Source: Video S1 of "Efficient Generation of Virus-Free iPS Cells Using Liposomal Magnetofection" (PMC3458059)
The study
The authors deliver two plasmids, one encoding Oct4, Klf4 and Sox2 and one encoding c-Myc, into mouse embryonic fibroblasts from CDF1 mice. The DNA is complexed with liposomes and magnetic iron oxide nanoparticles and drawn onto the cells with a magnetic plate. They then test the resulting cell lines for pluripotency, including differentiation into chosen cell types.

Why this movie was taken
It belongs to the cardiac differentiation test of line 1LMF-h-iPS 1 (one magnetofection cycle, half dose of plasmid). In the protocol, day 4 embryoid bodies are moved to EBM-2 endothelial basal medium for four days, then plated on gelatin-coated dishes on day 8 and kept in EBM-2 for 12 more days. The movie shows a cell mass from this line. It is a single transmitted-light view with no apparent fluorescent marker. Exact day of filming, frame interval, playback speed and scale are not given.

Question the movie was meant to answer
Does the cell mass show functional behaviour expected of cardiac cells; is there any movement, and if so where and with what timing?

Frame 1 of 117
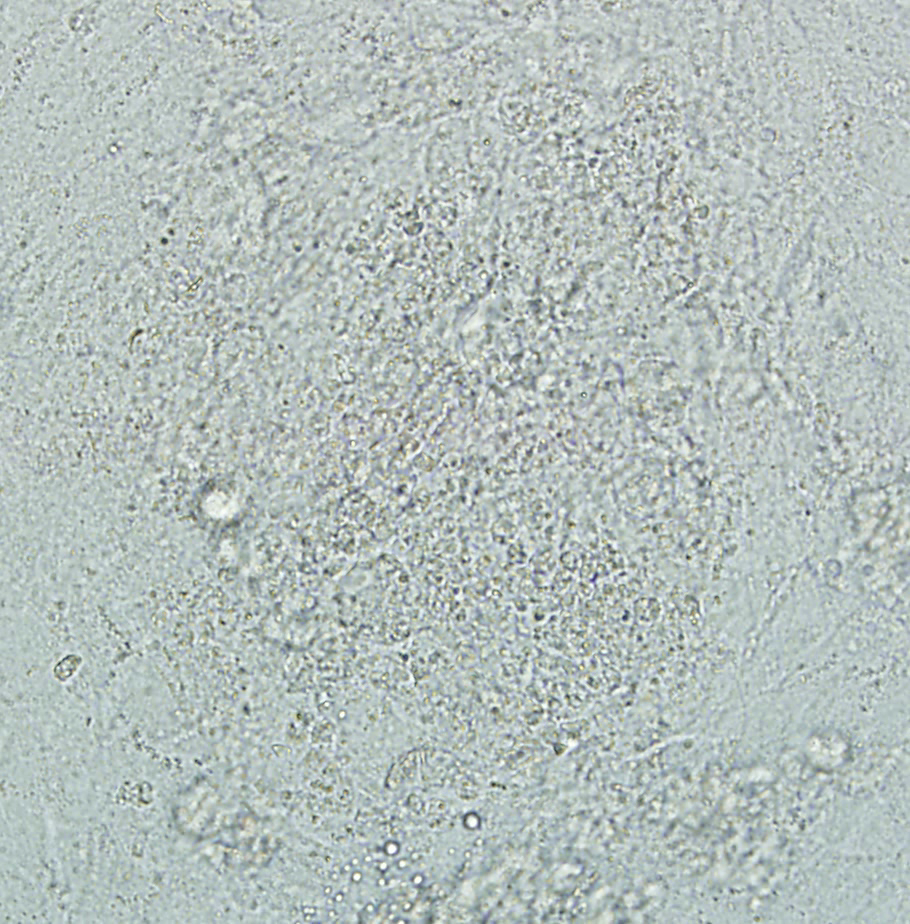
The culture is probably an embryoid body outgrowth from reprogrammed fibroblasts, which has attached and spread into a broad mound of tightly packed, granular cells. Around it the layer thins into smoother, flatter tissue with elongated cells and fibre-like tracks, probably stromal or endothelial-like, and smaller thick clumps lie beyond. Scattered round refractile bodies near the margin could be lipid droplets or blebs from dying cells.

Embryoid bodies commonly form mixed derivatives of several germ layers, so any cardiomyocytes here would be one population among many. In cardiomyocytes generally, pacemaker-like cells depolarise spontaneously, calcium enters and triggers more release from the sarcoplasmic reticulum, and actin-myosin sarcomeres shorten; gap junctions carry the excitation to neighbours, so a connected patch twitches together and then relaxes. Such a patch would also tug passively on the non-muscle cells attached to it.

The movie therefore tests function: whether part of the mass shortens and recoils repeatedly, in place and in synchrony, unlike slow crawling or whole-field drift. This frame is only the reference position. The tissue looks attached and largely continuous, but without a marker or resolvable striations, its texture cannot identify cardiac cells or tell whether they are contracted or at rest.

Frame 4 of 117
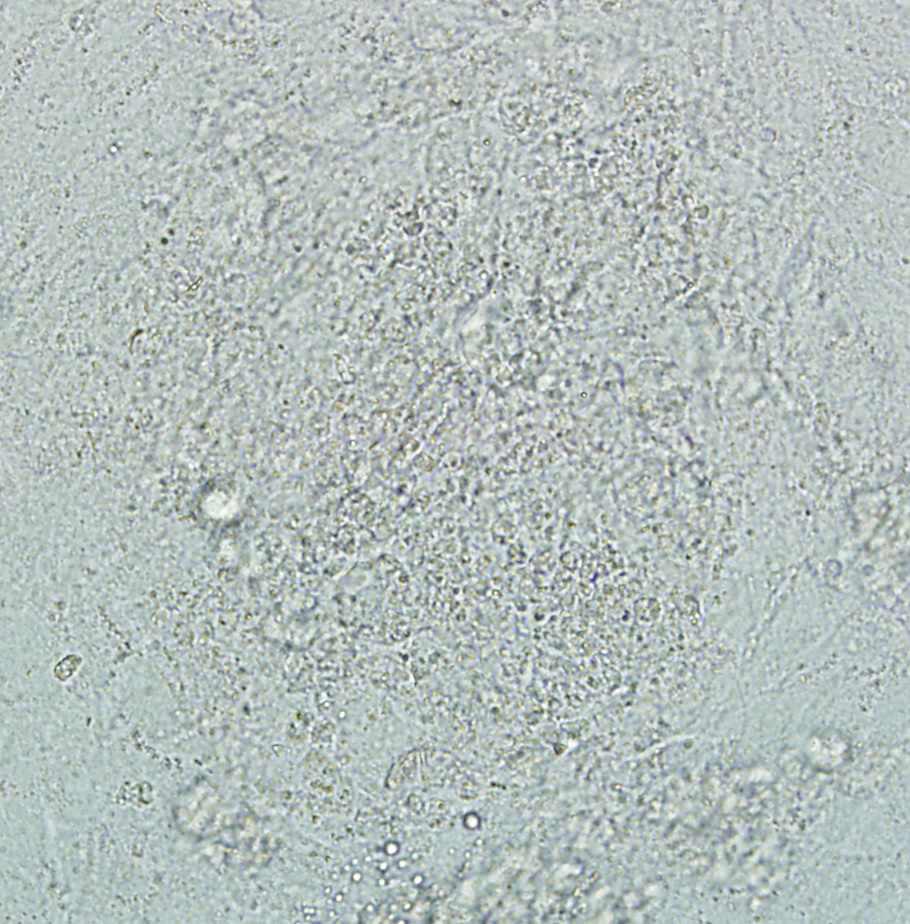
The cell mass is mechanically quiet over these first few frames. The dense granular core, the bright vacuole-like body at its edge and the flatter surrounding tissue all keep their positions relative to one another, and no patch visibly shortens or tugs on its neighbours. Faint differences in the fine texture are no larger than image noise, so they are not evidence of contraction.

This stillness does not argue against cardiac cells. Cardiomyocytes in culture relax between beats: calcium is pumped back into the sarcoplasmic reticulum and out of the cell, so cross-bridge cycling falls until the next depolarisation. A beating patch could be in that resting phase here, but so could tissue with no contractile cells, and the unknown frame interval leaves open how long this pause lasts. What the interval does provide is a stable baseline, with neither field drift nor detachment, against which a later local twitch should stand out.

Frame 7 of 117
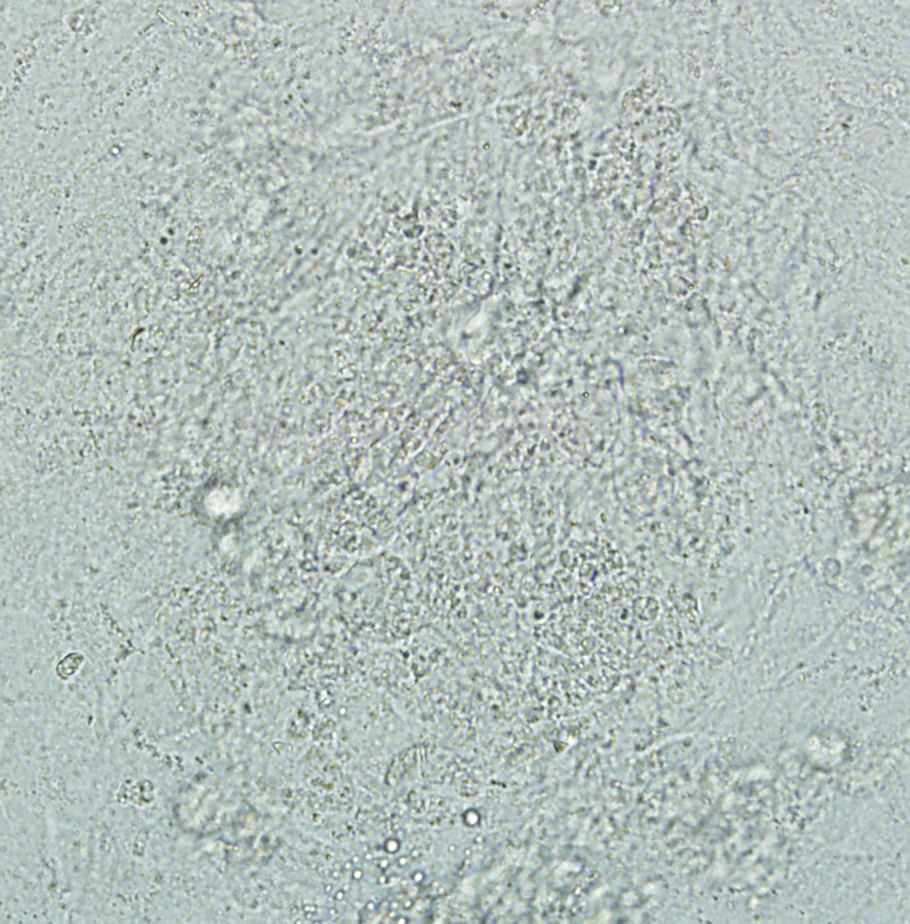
The cell mass now appears to shorten for the first time: its tissue is drawn slightly inward, as expected if a connected group of contractile cells is pulling on its surroundings. Granular cells in the upper core move down toward the central cleft, while the vacuole-like body at the margin and the round bodies below shift toward the core. The cleft changes shape, and straight fibre-like tracks across the upper mass stand out more clearly, either because they are under tension or because the mound thickens and brings them into focus.

Converging movement argues against simple drift. A refocusing artefact is less likely, because parts of the core move more than the far periphery, although focus may add to the texture change. Calcium-triggered sarcomere shortening spread through gap junctions probably drives this, with non-muscle tissue dragged along. Only recoil and repetition would distinguish a beat from slower, sustained contraction.

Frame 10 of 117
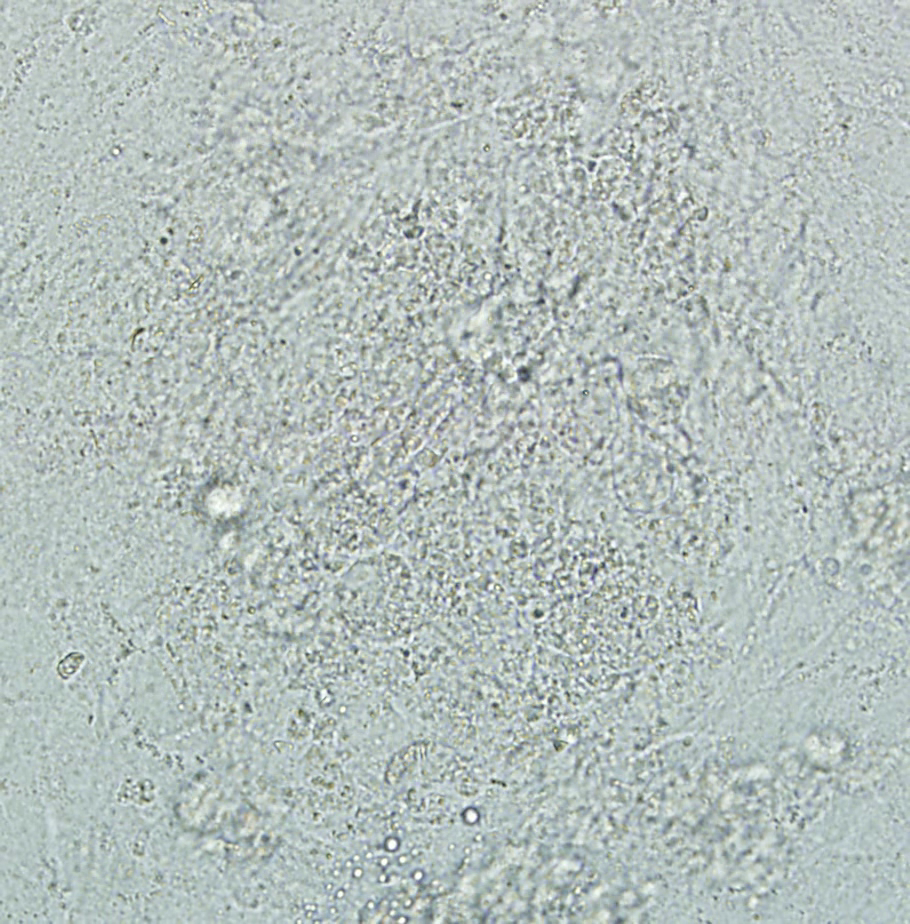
The cell mass reaches the height of its first shortening, with no recoil yet. About seven tenths of the inward travel was already present at frame 7, and the rest is added by frame 10, so the contractile cells develop most of their shortening very fast. Granular cells and a fibre-like strand in the upper core move down toward the central cleft, while the hooked strand below it moves up and catches up with the rest. The cleft's bright opening narrows and distorts. The vacuole-like body and the round bodies at the margin are towed just as strongly as the upper core, so passive tissue well outside the converging zone is tightly coupled to it; the flat tissue farthest out hardly moves.

This fast, directed convergence fits coordinated sarcomere shortening better than crawling. The movie shows a new view only every third frame, so the steps within it are not stages of contraction, and the unknown frame interval prevents a rate. The upper tracks fade as the pull grows, which weakens my earlier tension reading; the tissue probably thickens and changes focus. Without relaxation to the resting position, this is still not a demonstrated beat.

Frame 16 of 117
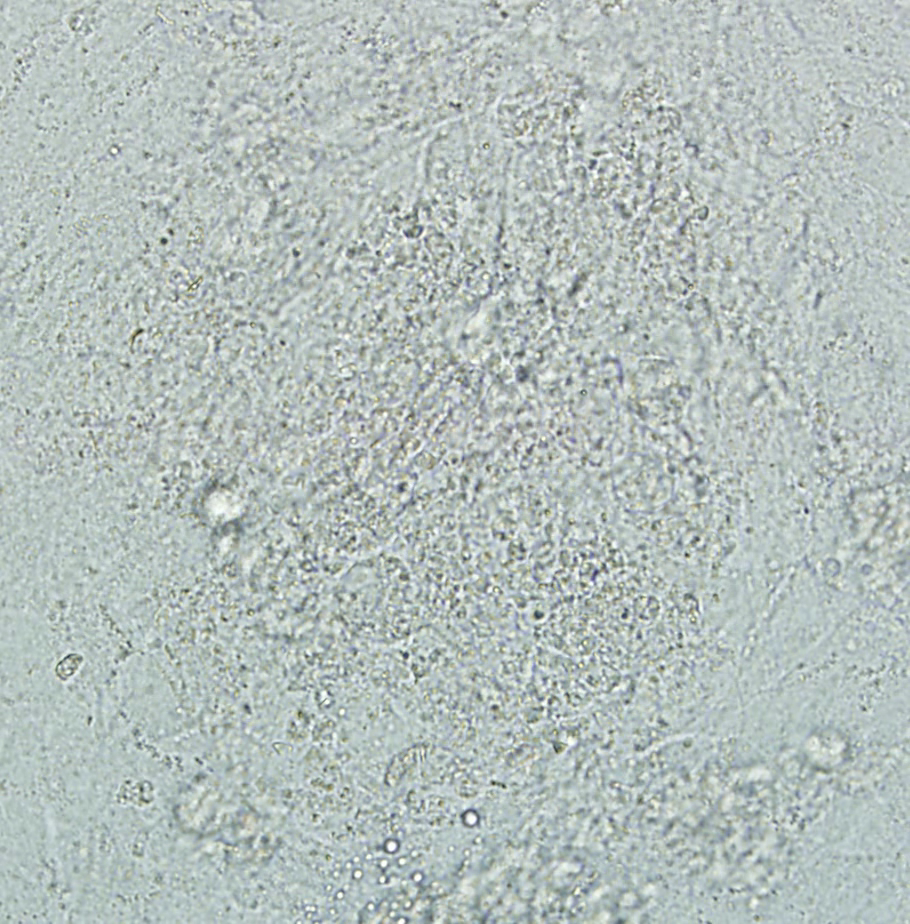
The contractile tissue is now relaxing, and has given back nearly half of its shortening by frame 16. Recoil begins almost at once, by frame 13, at the vacuole-like margin and across the upper core, while the hooked strand on the opposite side of the central cleft is still at full excursion and follows later. The upper core then eases back away from the cleft: a vertical strand lengthens upward and a curved strand above the granular cells comes into view. The vacuole-like body and the round bodies below retrace about two fifths of their coreward path. Opposite displacements above and below the core fit recoil better than drift, although changing focus contributes to how the strands look.

In cardiomyocytes, relaxation follows calcium removal from the cytosol and cross-bridge detachment; stored elastic strain in sarcomeres and matrix then pulls the tissue back, and the same may be happening here. The cleft remains narrow and slanted, so recovery is not complete. This supports a contraction-relaxation cycle over sustained shortening, but rhythm needs a second cycle, and movement alone does not establish cardiac identity.

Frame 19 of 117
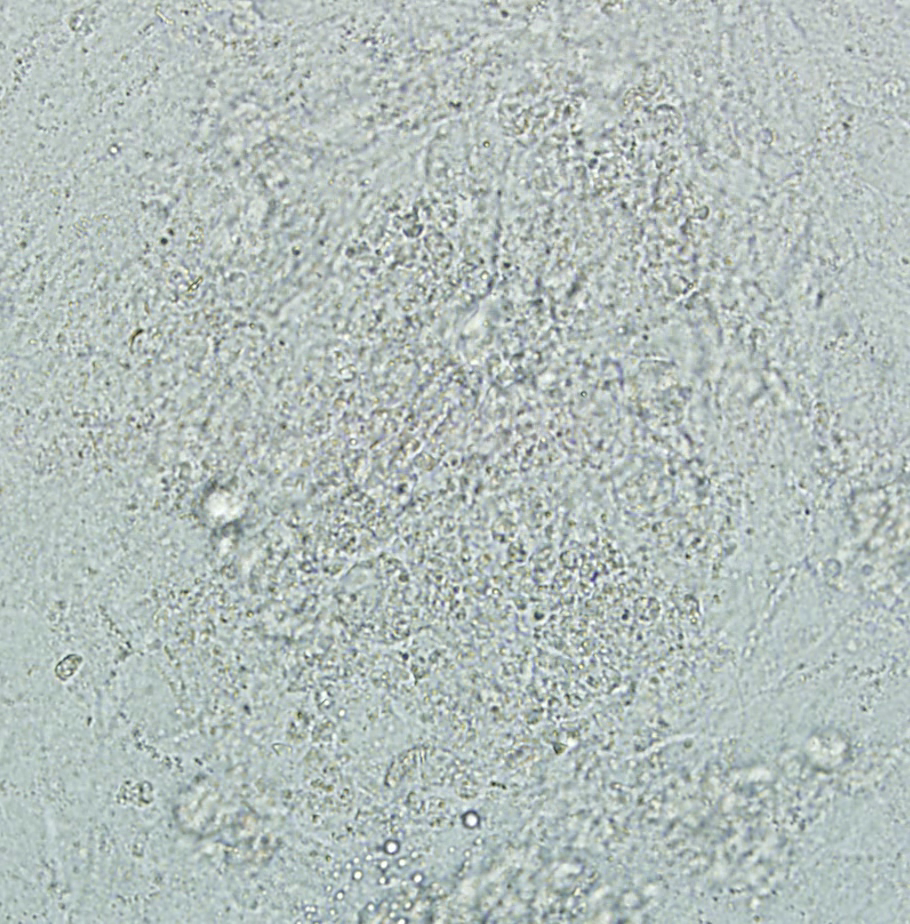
The contractile tissue continues to relax across the whole mass, and about seven tenths of the first shortening is now undone. Around the central cleft the bright opening broadens, the lower end of the strand above it shifts sideways, and the dark spot just below it loses definition. The vacuole-like body and the round bodies at the margin move farther outward, the granular cells at the upper right edge ease back up, and the hooked strand across the cleft, late to start recoiling, now returns quickly.

This widespread return fits falling cross-bridge tension throughout the contractile patch, with elastic matrix and attached cells reopening the gap. The tissue below the cleft comes back along a different path from the one it took inward, first pulled toward one side and then the other, probably because different parts of the patch contract and relax at slightly different times. The tissue may also be flattening, since some of the texture change could come from cells leaving focus. One shortening-and-recovery sequence is now well supported, although full return to rest and rhythm are not yet shown.

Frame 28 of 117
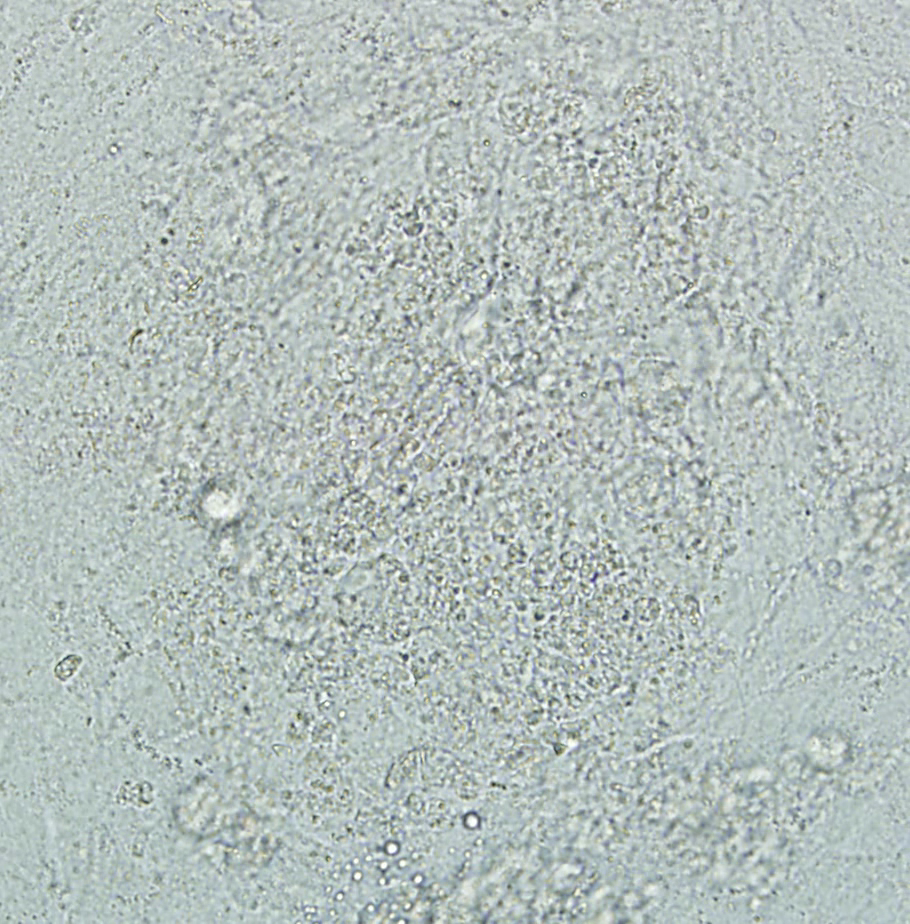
The cell mass works through the slow tail of its relaxation; no second contraction begins. Recoil decelerates steadily, from about three tenths of the peak shortening at frame 19 to less than a tenth by frame 28. The vacuole-like body at the margin keeps easing outward, covering roughly a quarter of its full excursion, and becomes rounder and more evenly rimmed. An oval outline in the lower core becomes clearer, and the tissue around the central cleft comes almost fully back to its starting position.

Shortening took only a few frames, whereas this recovery stretches over about twenty. In cardiomyocytes, a slow tail can come from gradual calcium removal and cross-bridge detachment, and here viscoelastic matrix and the towed non-muscle cells probably slow the return as well. Fast shortening followed by decelerating recoil fits a discrete twitch better than sustained contraction or crawling. Only a renewed pull at the same site would show repetition, and this recovery says nothing further about cell identity.

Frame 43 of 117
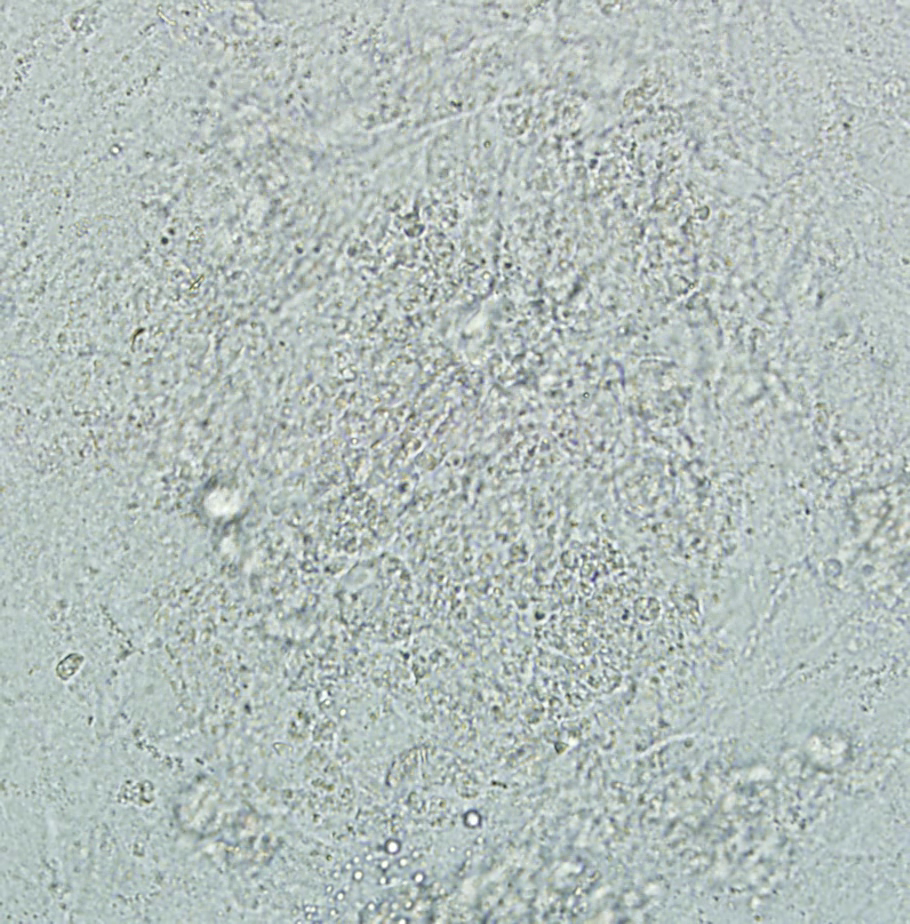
The contractile tissue completes its recoil by about frame 34, rests, then begins a second shortening that first shows at frame 43. The vacuole-like body and the round bodies below have already moved about half of the way coreward that they travelled in the first pull, the upper core has started down, the central cleft has changed shape, and straight tracks across the upper mass have reappeared, much as near frame 7. The hooked strand across the cleft has hardly moved yet. Some of the texture change is probably mound thickening that shifts focus, but inward shifts from different sides are hard to explain by focus or drift alone.

Onsets near frames 7 and 43 suggest roughly 36 frames between pulls, though two events cannot establish a regular rhythm. The second pull is caught at an earlier stage than the first was at frame 7, so this is a new contraction and not the clip looping. A rest followed by sudden, coordinated shortening would fit pacemaker-like cells reaching threshold and gap junctions recruiting their neighbours, with calcium-activated sarcomeres supplying the force. Repetition at the same site strengthens the case for beating over crawling or one-off sustained contraction; recoil is still to come, and cardiac identity remains an inference.

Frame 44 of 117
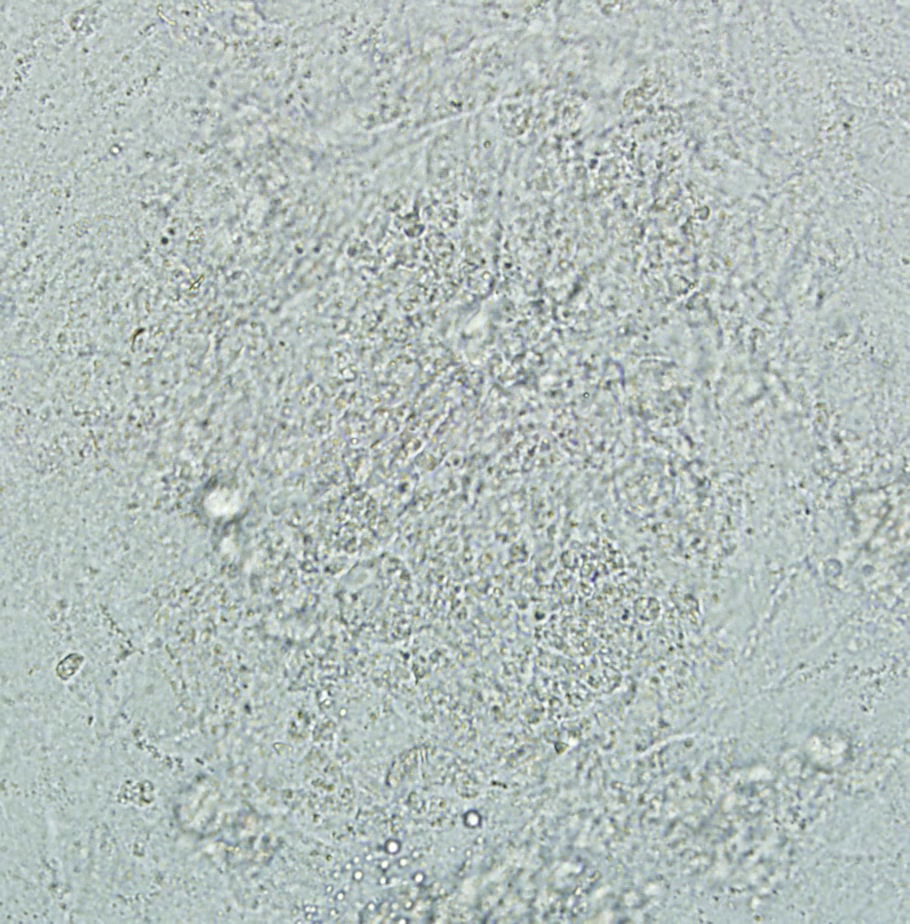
The contractile tissue shows nothing new here, because the movie presents the same view at frames 43 and 44. The unchanged cleft, strands and vacuole-like body therefore do not report a held contraction or a gap between stages of shortening, and no calcium or cross-bridge state can be read from this step.

Each view appears to be shown for three frames throughout, so events are timed only to within about three frames. The case for beating rests on the pull recurring at the same site, and the second recoil has yet to appear.

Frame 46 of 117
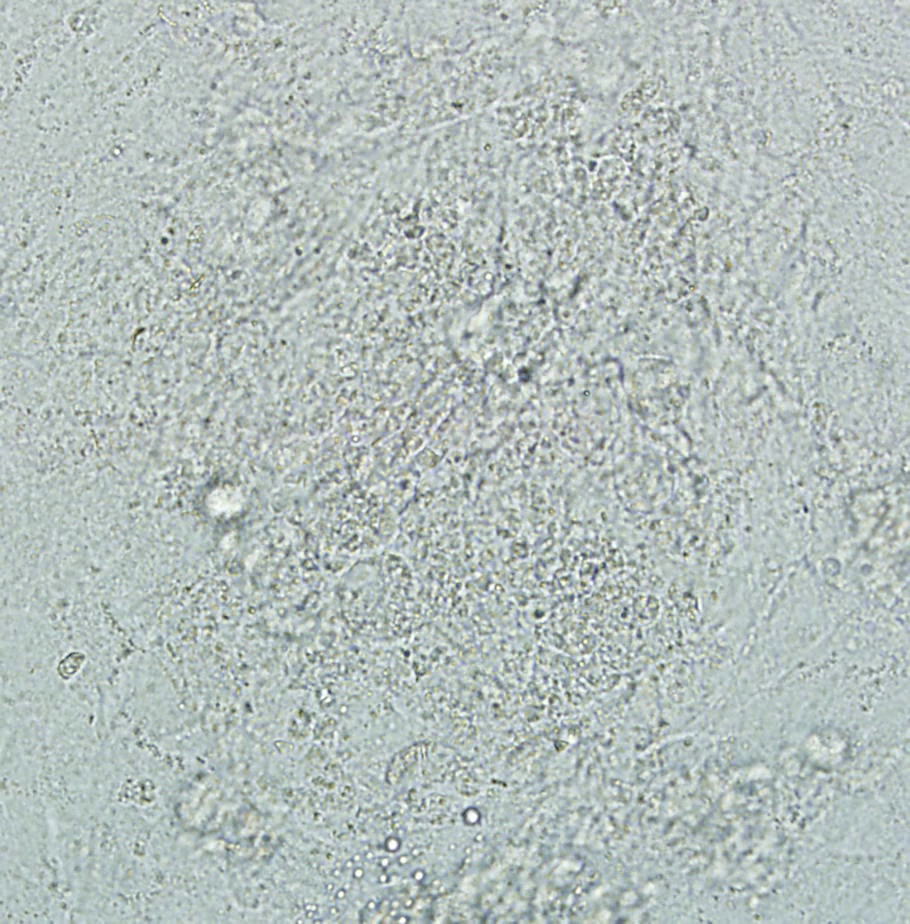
The contractile tissue completes its second shortening, roughly doubling the inward travel seen at frame 43. Granular cells and a strand above the central cleft move down while the hooked strand and small particles below it move up. The vacuole-like body and the round bodies at the lower margin are towed coreward by as much or more, although they lie well outside the converging zone. The tissue crowds together most strongly in the upper core around and beside the cleft, and in a second, smaller spot in the granular cells toward the vacuole-like side, where its projected area falls locally by around a tenth. These are the likeliest sites of contractile cells; the lower mass mostly travels with little shortening of its own.

The cleft's opening narrows and distorts, and the dark spot just below it, which lost definition during the first recoil, becomes sharp again, probably as the tissue there thickens or tilts into focus. Convergence from opposite sides argues against stage drift. The build-up resembles the first pull at frames 7 to 10, about 36 frames earlier, which strengthens the case for a repeating beat driven by the same coupled patch. Recoil has not begun, and regularity needs a third cycle.

